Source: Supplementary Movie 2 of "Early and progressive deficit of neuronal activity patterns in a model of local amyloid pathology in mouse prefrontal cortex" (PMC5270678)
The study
The authors inject an adeno-associated virus carrying mutated human amyloid precursor protein (hAPP) into the prefrontal cortex of adult mice, to model Alzheimer's-type pathology in one brain region, and examine glia, protein deposits and neuronal activity over the following months.

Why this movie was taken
It is the control for the microglia imaging. The mouse is CX3CR1-GFP+/-, in which microglia are labelled with GFP (green). It is a sham animal: no hAPP virus; by the methods, controls received only a tdTomato virus, whose red signal is not seen in the frames shown. In vivo two-photon time series (960 nm) through a cranial window over the prelimbic cortex, four weeks after injection, under light isoflurane anaesthesia. Methods give one image every 10 s for 10 min (60 images); this file has 56 frames, so the exact span is unsure. No clock or scale bar is seen; images of this size are stated as about 163 x 163 µm.

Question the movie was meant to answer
What shape do microglia have in control cortex, and what do their cell bodies and processes do over several minutes?

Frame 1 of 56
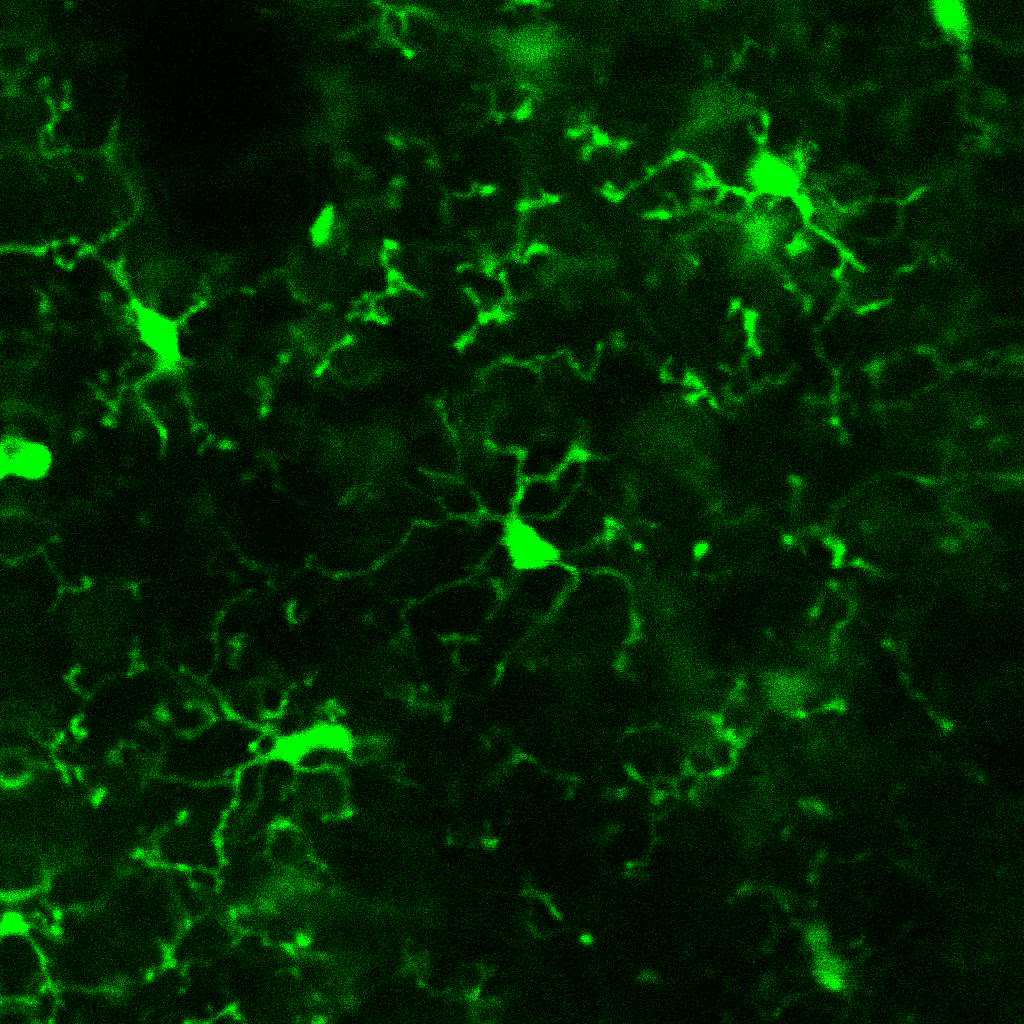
Microglia, the resident immune cells of the brain, tile this patch of prelimbic cortex, each with a small soma and thin, branched processes. GFP made from the CX3CR1 locus fills their cytoplasm, so the signal reports cell shape rather than activation; neurons, astrocytes and vessels are present but unlabelled. In healthy cortex, other work shows that somata stay put while actin-driven process tips extend and retract within minutes, sampling synapses and extracellular space. Tissue damage releases ATP, which draws processes in through P2Y12 receptors; sustained activation often thickens and shortens them. This sham animal, with no hAPP, gives the baseline for judging microglia near amyloid pathology. Light isoflurane matters too, since anaesthesia can itself alter surveillance.

The cells now look ramified, as expected of surveying microglia. The central one has a compact soma about 8 µm across and slender branches reaching roughly 35 µm, and the clearest somata lie some 45–70 µm from their neighbours, without clustering. Many short, branched pieces have no visible soma and are probably arbors crossing the optical plane from cells above or below. No shared target attracts the processes here, but one frame cannot show whether they are moving.

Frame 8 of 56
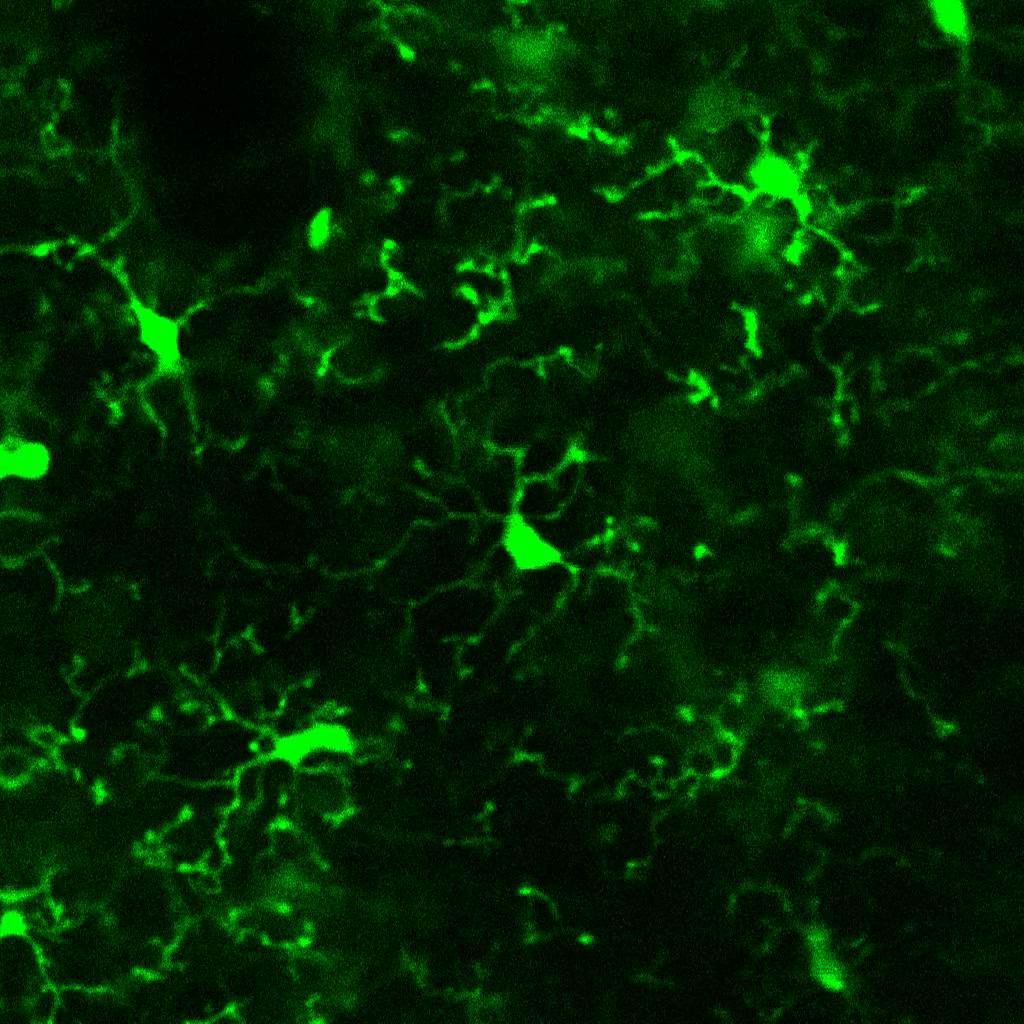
The microglia are surveying: they remodel their fine terminal twigs while somata and main branches hold still. Over seven frame intervals, about 70 s if the 10 s cadence applies, the central soma and its primary processes keep their positions, but small side twigs appear along its lower branch. In the arbor piece between this cell and its upper neighbour, hooked arms lengthen and bend, whereas the branched cluster closer to that neighbour gradually loses a twig of about 3–5 µm and becomes more compact.

Such local gain and loss probably reflects actin polymerizing in some tips and disassembling in others, letting each cell sample new spots without moving its body. Extension and retraction occur side by side, with no convergence on a common point, which argues against an injury-like ATP source here. Some twigs may simply have crossed the optical plane, but stable somata and opposite changes in nearby twigs make a focus shift alone unlikely.

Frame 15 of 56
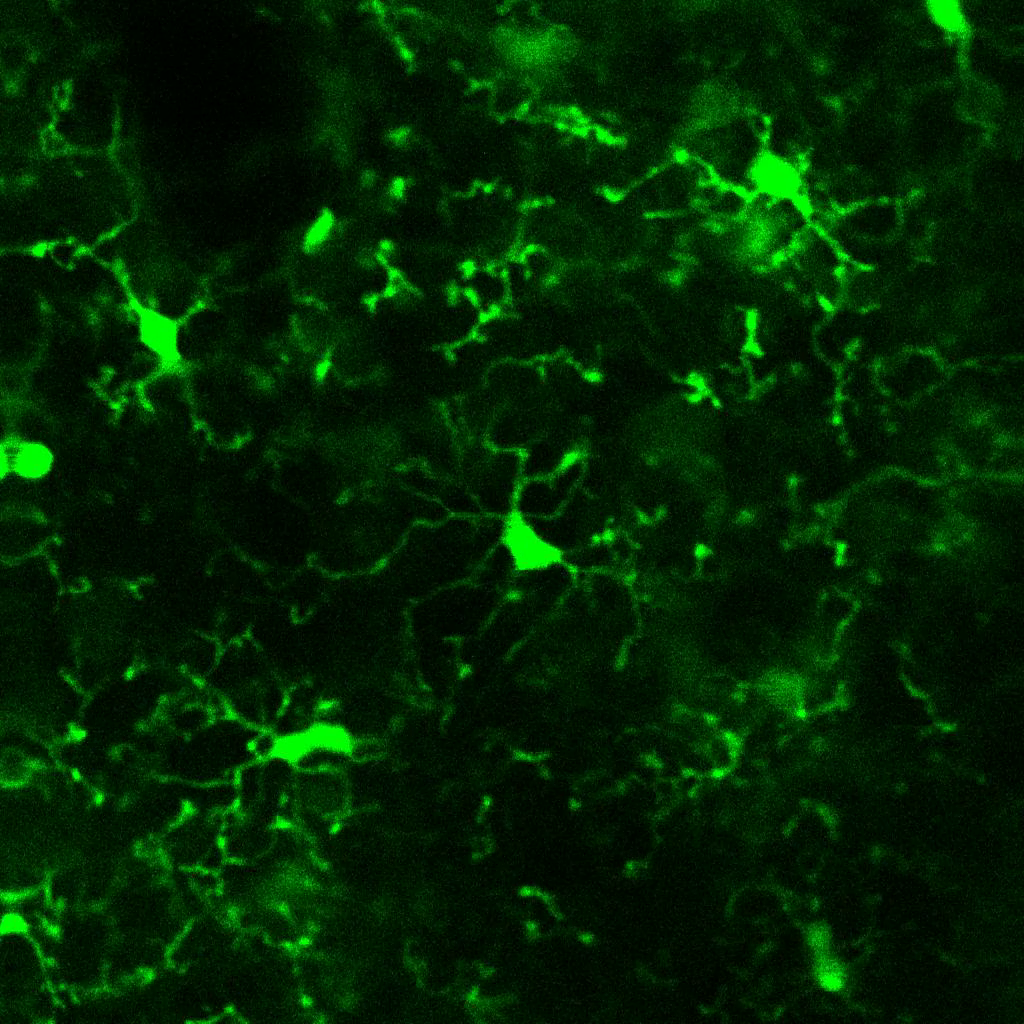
The microglia keep surveying, and some twigs now reverse course. The hooked arms lengthening earlier, between the central cell and its upper neighbour, pull back early in this interval into short, knobbed stubs, while their parent branch stays put. Just below, a bright swelling slides about 5 µm outward along an existing process around mid-interval, and by the end sits at a sharp bend. The thin hook beyond that bend was already there and does not lengthen, so contents are shifting along the process rather than its tip advancing.

The swelling is probably a packet of cytoplasm in transit, and the knobs cytoplasm gathered as actin is rearranged; brief contact with a synapse or other partner could also produce them, but partners are unlabelled. Near the dark, probably vascular, area, the cell's fine side branch fades as its lower twigs become bushier, though tilting out of plane could contribute.

The clearly visible somata hold position and most main branches do too, although the bright end of the central cell's thick upper side branch starts to draw back, by about 1 µm. Tips still share no target, so this looks like local probing rather than migration or a damage response.

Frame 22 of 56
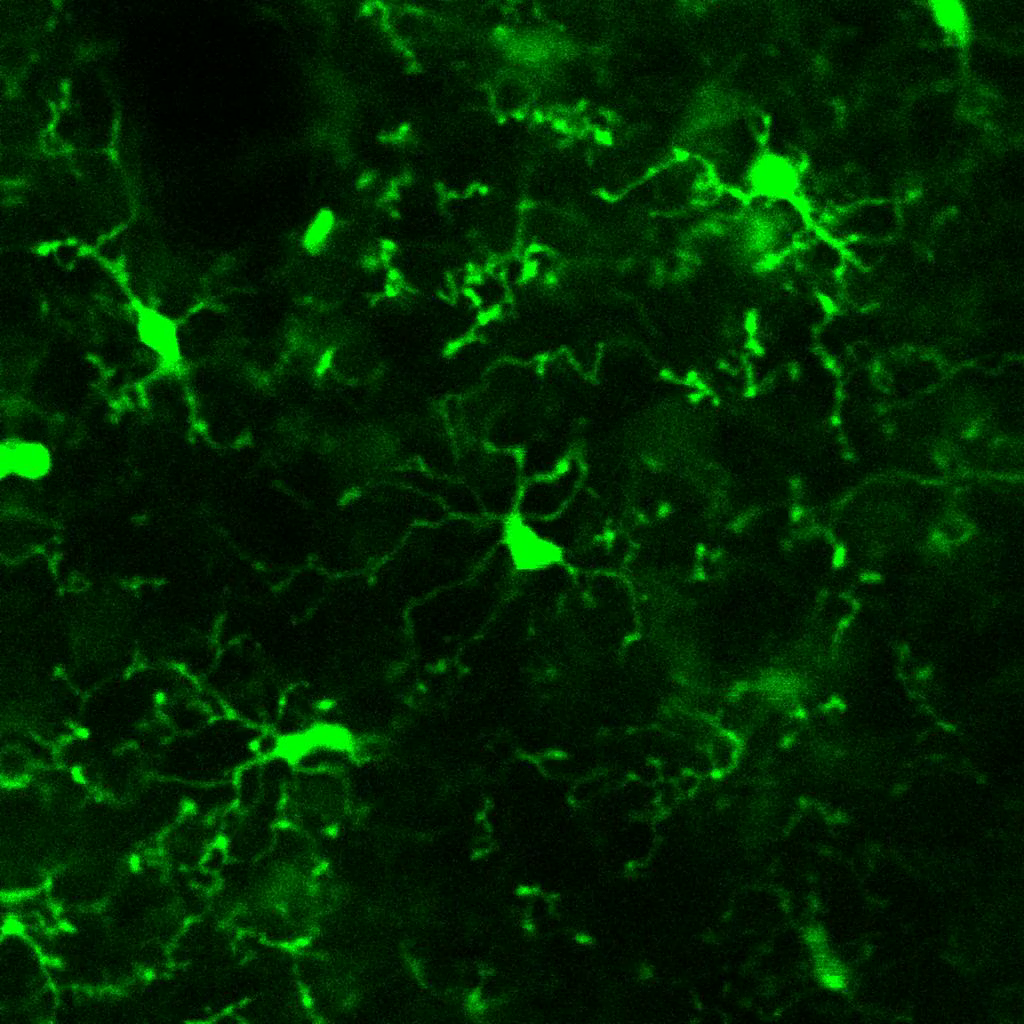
The microglia are still surveying, and some twigs that stopped or shrank earlier now probe in new directions. The process between the central cell and its upper neighbour keeps its thin hooked end throughout, but the bright swelling at its bend shifts back toward the base and is gone by the end. The swelling was therefore transient and moved in both directions without changing the process's reach, which fits cytoplasm being redistributed inside it, although a brief contact remains possible.

The branched cluster that had become compact regrows a side twig of about 4 µm, mostly in the second half, and the knobbed arms above it curl out again. Loss was thus reversible there, as expected of surveillance rather than lasting withdrawal. Meanwhile, the central cell draws the bright end of its thick upper side branch back by nearly 3 µm. Its lower process pulls back about 3 µm to a knobbed tip, and several finer lower branches fade, perhaps partly by leaving the optical plane. The cell beside the dark area also loses sight of the thin outer end of its process toward the field edge.

Somata stay in place and tips still do not converge, so no damage response is evident.

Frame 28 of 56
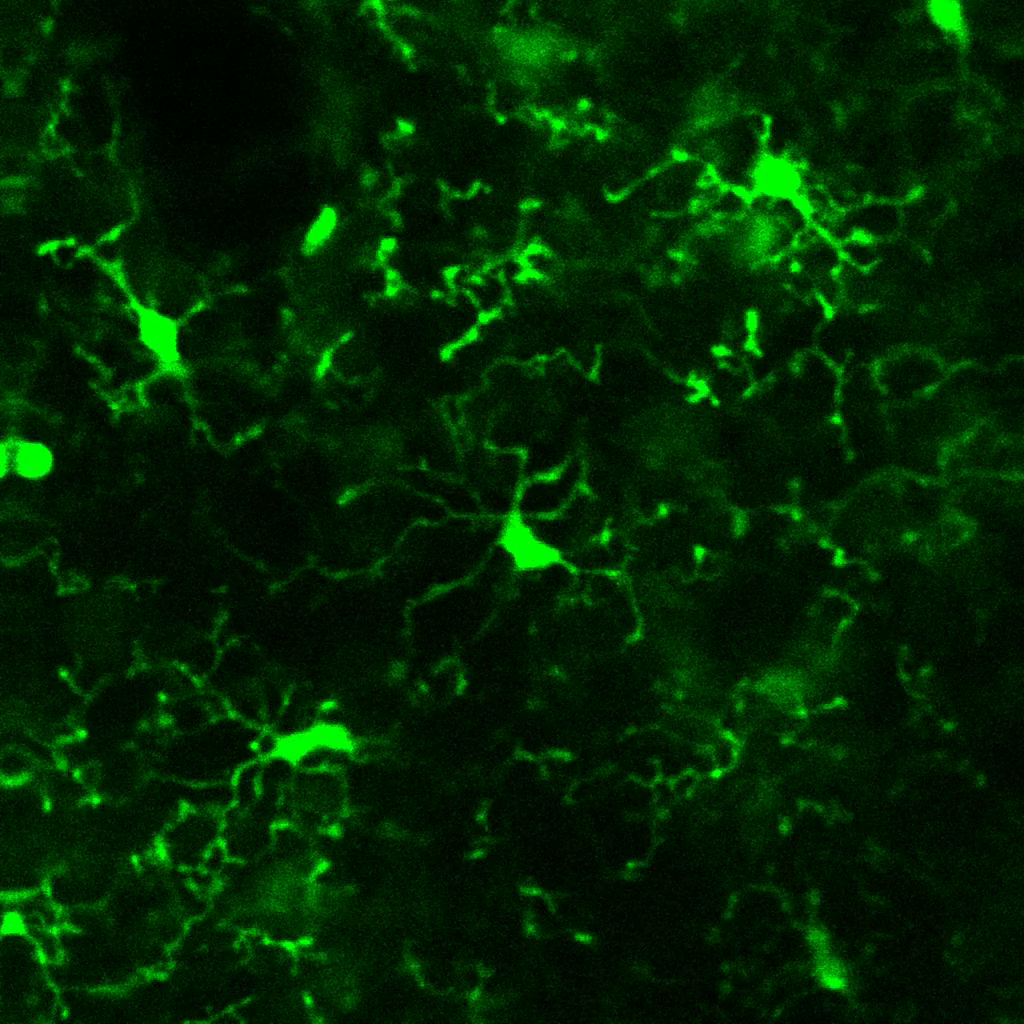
The microglia keep surveying, and a twig can lose its swollen end yet keep a thin shaft. The branched cluster beside the upper neighbour loses the bright knob on its regrown side twig in the first half of this interval, while a thinning tail of about 3 µm remains. Meanwhile the adjacent arbor piece sends a thin arm about 8 µm toward that neighbour's descending process by mid-interval and adds a knobbed twig on its other side. The descending process thins along its upper stretch and forks near the arm. One plane cannot show whether the two touch or belong to the same cell; in other work, neighbouring microglia usually withdraw after brief contact.

The central cell's thick upper side branch keeps withdrawing, its bright end moving another 2 µm or so toward the soma while a thin strand still marks its former course. That is slow, sustained retraction in one branch beside others that gain or hold, which suggests that actin assembly and disassembly are controlled locally, tip by tip, though some thinning could reflect processes leaving the plane. The central cell's knobbed lower tip and the hook above this cell mostly hold, so tips pause as well as move. Somata stay put, with no shared target.

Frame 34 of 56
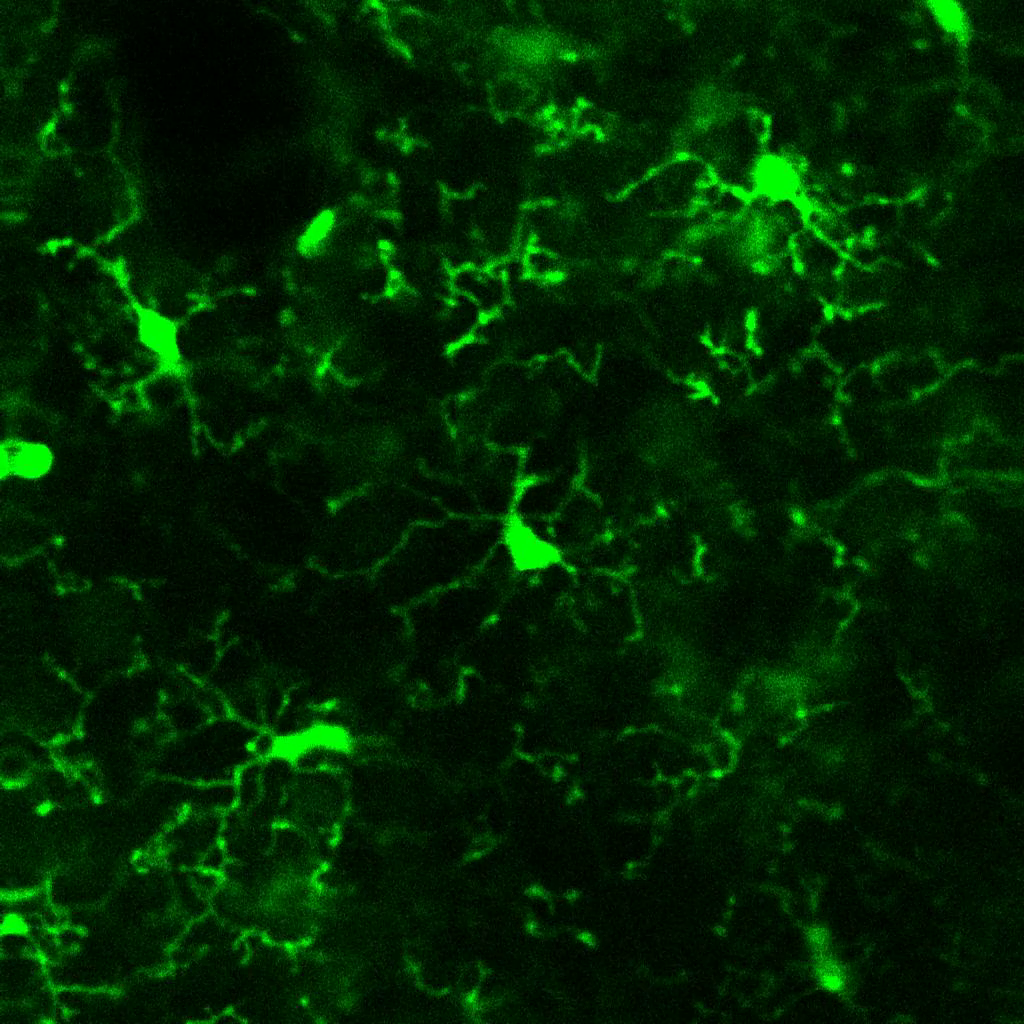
The microglia keep surveying, and a swollen tip here turns into branches. In the arbor piece beside the upper neighbour, the knobbed twig added earlier stays blunt through mid-interval, then sends out a thin arm of about 4 µm and forks. The swelling slims as the arms emerge, which fits stored cytoplasm feeding new twigs once actin polymerizes, although a brief contact before branching is not excluded. The adjacent compact knot barely changes and keeps its thin tail.

The hooked arbor piece above the central cell opens in the first half, sending out a knobbed arm that then holds. The central cell does the reverse: its thick upper side branch, already withdrawing for some minutes, shortens by a further 4 µm or so and faster than before, about 4 µm per minute, until only a stub is left. The thin strand beyond it disappears too. The neighbouring branch thins and now ends in a small fork. Even a stout branch is therefore not permanent, and its steady retreat toward the soma looks like true retraction rather than tilting out of the plane.

With gain and loss still mixed, somata fixed and no shared target, these cells appear to be redistributing their sampling sites rather than withdrawing.

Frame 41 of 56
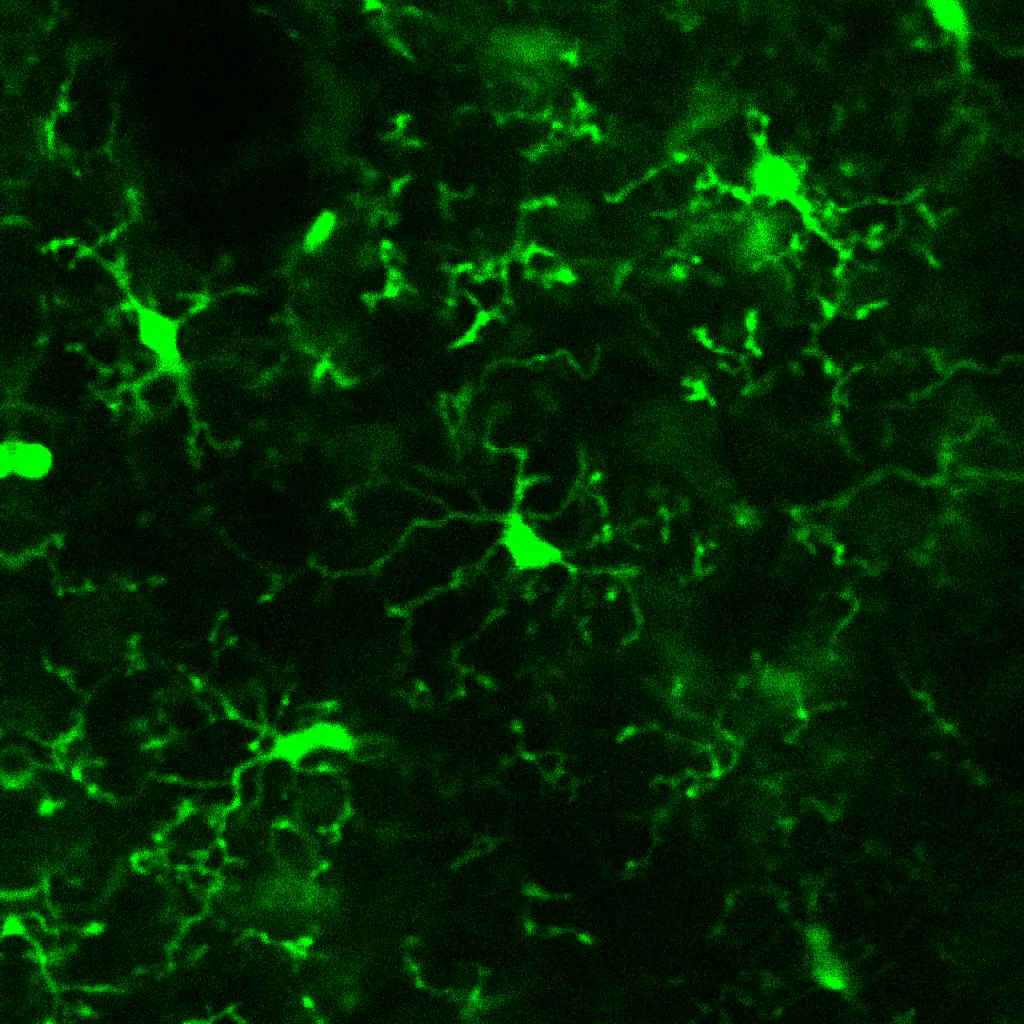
The microglia keep surveying, and the central cell does not rebuild the side branch it withdrew, which stays a stub. Its neighbouring branch instead puts out a knobbed side twig in the second half, the clearest gain here. The fine arc curling from its upper process, faintly visible from the start, brightens around mid-interval. Below the soma, a fine process again links to a small fork some 10 µm away, along a track it held in the opening minutes. Reappearance on an old track fits processes returning to the optical plane better than new growth.

The upper neighbour's descending process now runs almost continuously into the arbor below, suggesting that the arbor belongs to this cell. The nearby compact knot draws in the thin tail of its former side twig, about 2 µm, mostly by mid-interval, so that slow loss is now complete. The cell beside the dark area keeps its ascending process: a short stretch dims in the last frames, but the outer part stays visible in place, so the cell has not withdrawn it.

Somata hold position, and gains and losses still point in different directions, without an injury-like target.

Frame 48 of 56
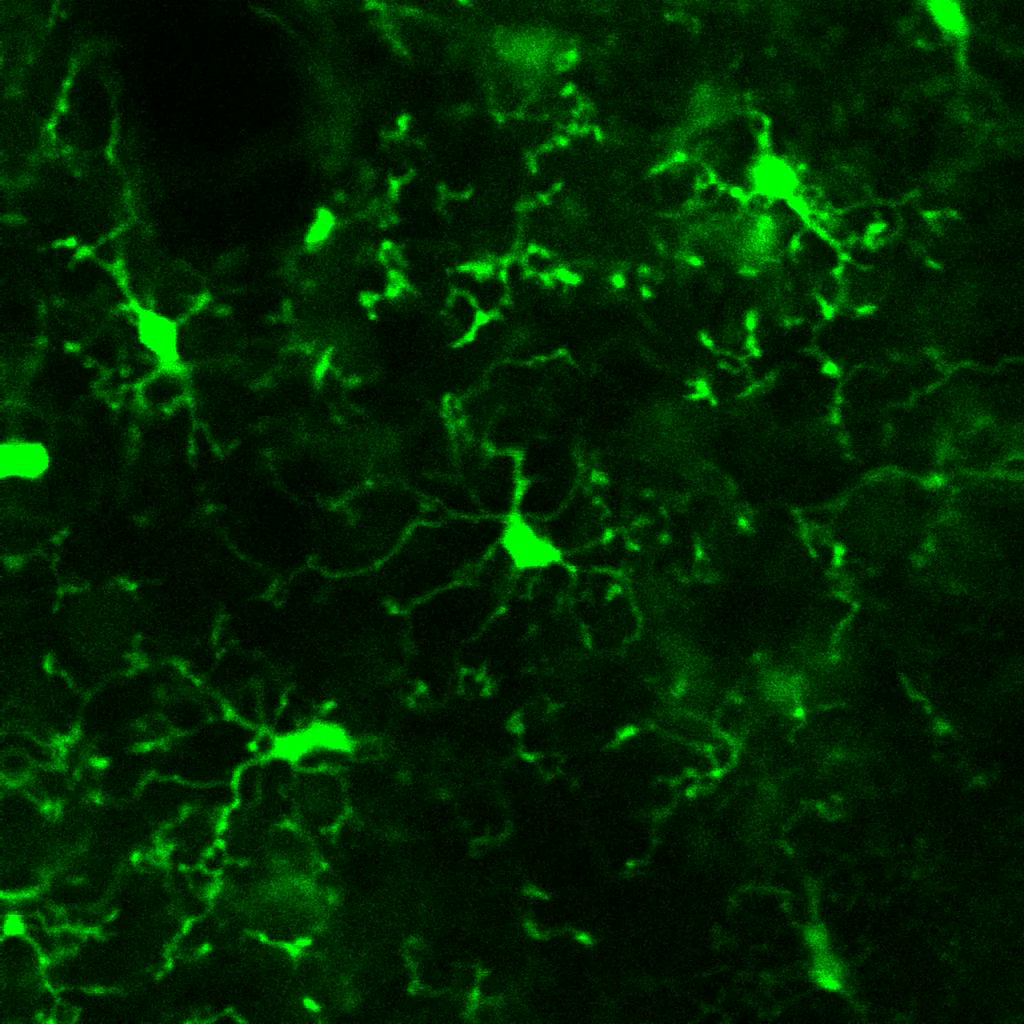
The microglia keep surveying, and two processes now withdraw while others hold. The upper neighbour's side process pulls back about 7 µm around mid-interval, leaving a short forked end on an anchored base. Toward the central cell, the long process with the hooked end, whose reach had not changed since the start, loses its hook and shortens by about 8 µm, mostly in the second half, its end moving steadily back along the old course. This fits local actin disassembly after a long pause. It runs near 10 µm per minute, faster than the 2.4 µm per minute average of basal tips in brain slices (PMC4634193), so dimming of the thin end may exaggerate it. The two lie far apart and leave no common point, so no shared repellent or target is evident.

The upper neighbour's descending process gains a bright knob along the shaft, probably gathered cytoplasm, and small rounded knobs brighten beyond the arbor piece's tip. These might be varicosities of one thin process weaving through the plane. The central cell's link to its lower fork dims while the fork opens into a small ring of knobs. The cell beside the dark area shows its ascending process unbroken again, so the earlier gap was only brief.

Somata and the compact knot stay put, and no shared target emerges.

